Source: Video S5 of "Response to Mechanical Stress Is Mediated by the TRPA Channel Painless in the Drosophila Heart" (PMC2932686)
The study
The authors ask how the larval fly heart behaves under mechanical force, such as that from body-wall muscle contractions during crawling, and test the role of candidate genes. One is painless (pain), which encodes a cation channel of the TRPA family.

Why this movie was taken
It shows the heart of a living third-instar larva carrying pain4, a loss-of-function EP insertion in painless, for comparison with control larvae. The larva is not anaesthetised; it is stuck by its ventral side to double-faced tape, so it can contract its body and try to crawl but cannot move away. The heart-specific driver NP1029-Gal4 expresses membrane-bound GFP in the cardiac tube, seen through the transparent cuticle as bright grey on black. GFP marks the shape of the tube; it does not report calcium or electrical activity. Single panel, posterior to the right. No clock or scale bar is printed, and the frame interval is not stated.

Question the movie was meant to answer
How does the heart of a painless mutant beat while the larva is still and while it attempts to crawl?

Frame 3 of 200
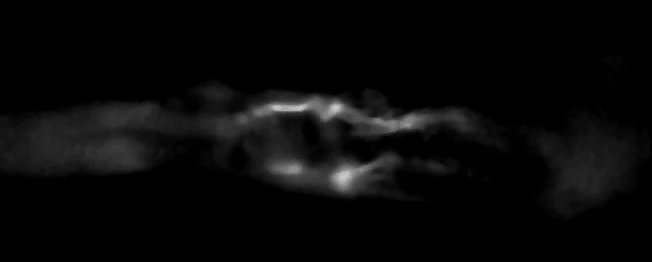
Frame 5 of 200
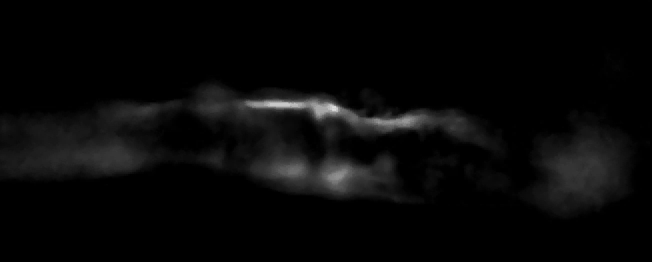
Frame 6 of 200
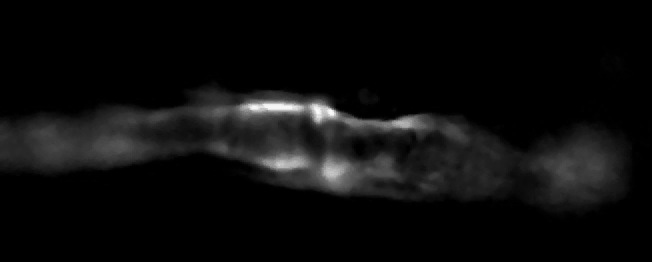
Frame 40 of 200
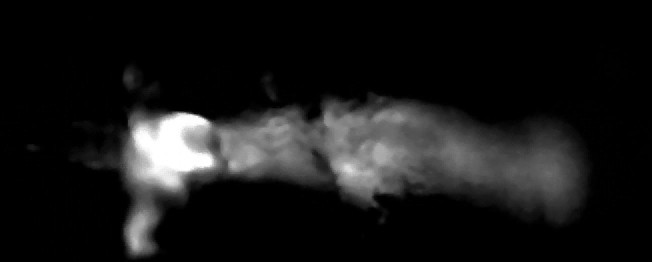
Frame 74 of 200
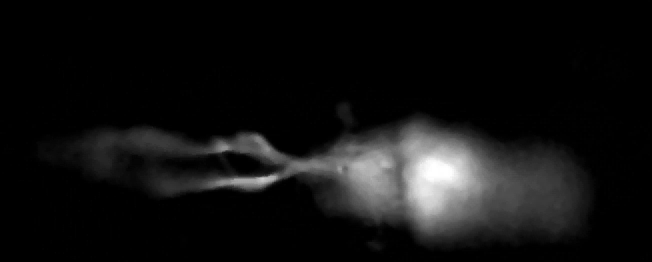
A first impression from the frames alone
The painless mutant heart does not pause while crawling force bunches and unfolds it. Seen: the tube is pushed together, creased and later unfolded, while membrane GFP keeps pulsing. My counts give 4.6 to 5.6 frames between contractions throughout. The front segment closes and reopens near frame 74, and the bunched rear pulses at the same period in the kymograph. Context: the wild-type companion movie loses its rhythm during a general contraction. Inference: severe deformation alone does not stop the myogenic pacemaker, so the pause in the wild type is probably an active response that needs Painless. This answers the study's own question, so it is important but not unexpected.

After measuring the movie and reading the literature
Painless-mutant heart keeps beating while squeezed
In one filmed fly larva with a disrupted painless gene, the heart was squeezed to about two thirds of its length during a crawling attempt and kept beating with a slight slowing, whereas a filmed normal heart squeezed about as much stopped, as the source paper already reports.

What cannot be settled here comes first. There is one squeeze in one pain4 larva, no force measurement, no voltage or calcium record in this animal, and no proof that pain4 is null. The cause rests on the source paper's experiments, not on this movie.

A Drosophila larval heart is a thin muscular tube that the body wall squeezes at each crawling stroke. In normal larvae it stops, relaxed, during the stroke. The first reader saw that in this painless mutant it does not, and that is correct.

I found 41 contractions in 200 frames, 4.5-5.6 frames apart, with none missed. The front tube visibly closes and reopens while the rear is bunched, and six of six bands followed with the tissue show eight brightness cycles in frames 37-76. The evidence is weakest in the creased middle: beat signal there falls to a quarter to a half of rest, and tube width alone misses beats in three of six bands. The period also lengthens, from about 4.8 to 5.2-5.4 frames, then recovers.

All five other movies opened fit, one larva each. Wild type S3 goes 67 frames without a true beat against about 7 at rest. S1 is quiet during two body contractions, and anaesthetised S2 does not pause. Rescue S6 arrests. Heart knockdown S4 beats on but slows from about 5 to 7-8 frames. Tracked shortening was similar in mutant, wild type and knockdown (0.69, 0.69, 0.66), so weaker squeezing is not an obvious explanation, though length is not force.

The best explanation is the one proposed: the pause is an active response needing Painless in the heart. The paper supplies the support. Mutant action potentials persist during body movement, pipette pressure does not stop pain4 hearts and osmotic shock does not stop pain1 hearts, 50 C heat does not stop pain4 hearts, and heart re-expression restores the pause. Against a simple on-off reading, knockdown hearts still arrest briefly under pressure, which the authors put down to partial knockdown. How force engages Painless is open.

This is not new. Fig 2C b is the trace of this very movie. The nearest other paper opened gives Piezo an opposite role in stressed adult hearts.

The only remainder is the transient slowing that Fig 2C's legend calls 'regular frequency'. Leftover channel or simple loading would explain it, pipette pressure gave 0% change in pain4, and slight slowing after osmotic shock is already tabulated. I rate it minor.

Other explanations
(a) Pulsing is body-wall motion, not heartbeat: 0.02. Against: lumen closes and reopens, phase continuous with rest in 6 of 6 bands. 
(b) The mutant heart was squeezed less: 0.08. Against: shortening matches in 1 mutant and 1 wild type; direct pipette pressure gives 0% change in pain4, n = 5. For: one larva each, crude tracking. 
(c) The faster mutant pacemaker overrides the stimulus instead of failing to sense it: 0.1 as contributor. For: mutants beat 24-37% faster. Against: 50 C heat stops wild type and speeds pain4. 
(d) Exposure, splice or repeated-frame artefact: below 0.01.

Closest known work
PMC2932686 (source, opened): nearest; same movie, same claim, plus electrical records and rescue. Nothing of the finding as written is left as new. 
PMC9515499 (opened, passages): adult hearts lacking Piezo arrest in diastole under osmotic or pressure stress while most controls keep beating; cites the painless result. Different channel, stage and direction of effect. 
PMC7825143 (opening seen only): TrpA1 and temperature in larval heart; not mechanical. 
PMC8382116 (opening seen only): review of mechanosensitivity of the mammalian sinoatrial node.

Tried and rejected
Fixed front window (x 40-130): irregular false maxima (mean 4.49 frames) because tissue slid through; replaced by tissue-following bands. Tube-width measure: loses beats in 3 of 6 main-movie bands where the tube is creased, so it is not used for timing there. In RNAi S4 the reverse holds: brightness misses beats (gaps of 11-37 frames in several bands) but width gives 7-8 frame intervals in most bands, and frames show beats. Peaks at frames 95 and 107 in S3: shape change, rejected by eye; front band 2-4 of S3 still yields such false events. Whole-field brightness fails in S1, S2 and S6; row profiles used. Correction notice of the paper not openable. Frame interval unknown, so no beats per minute are given.

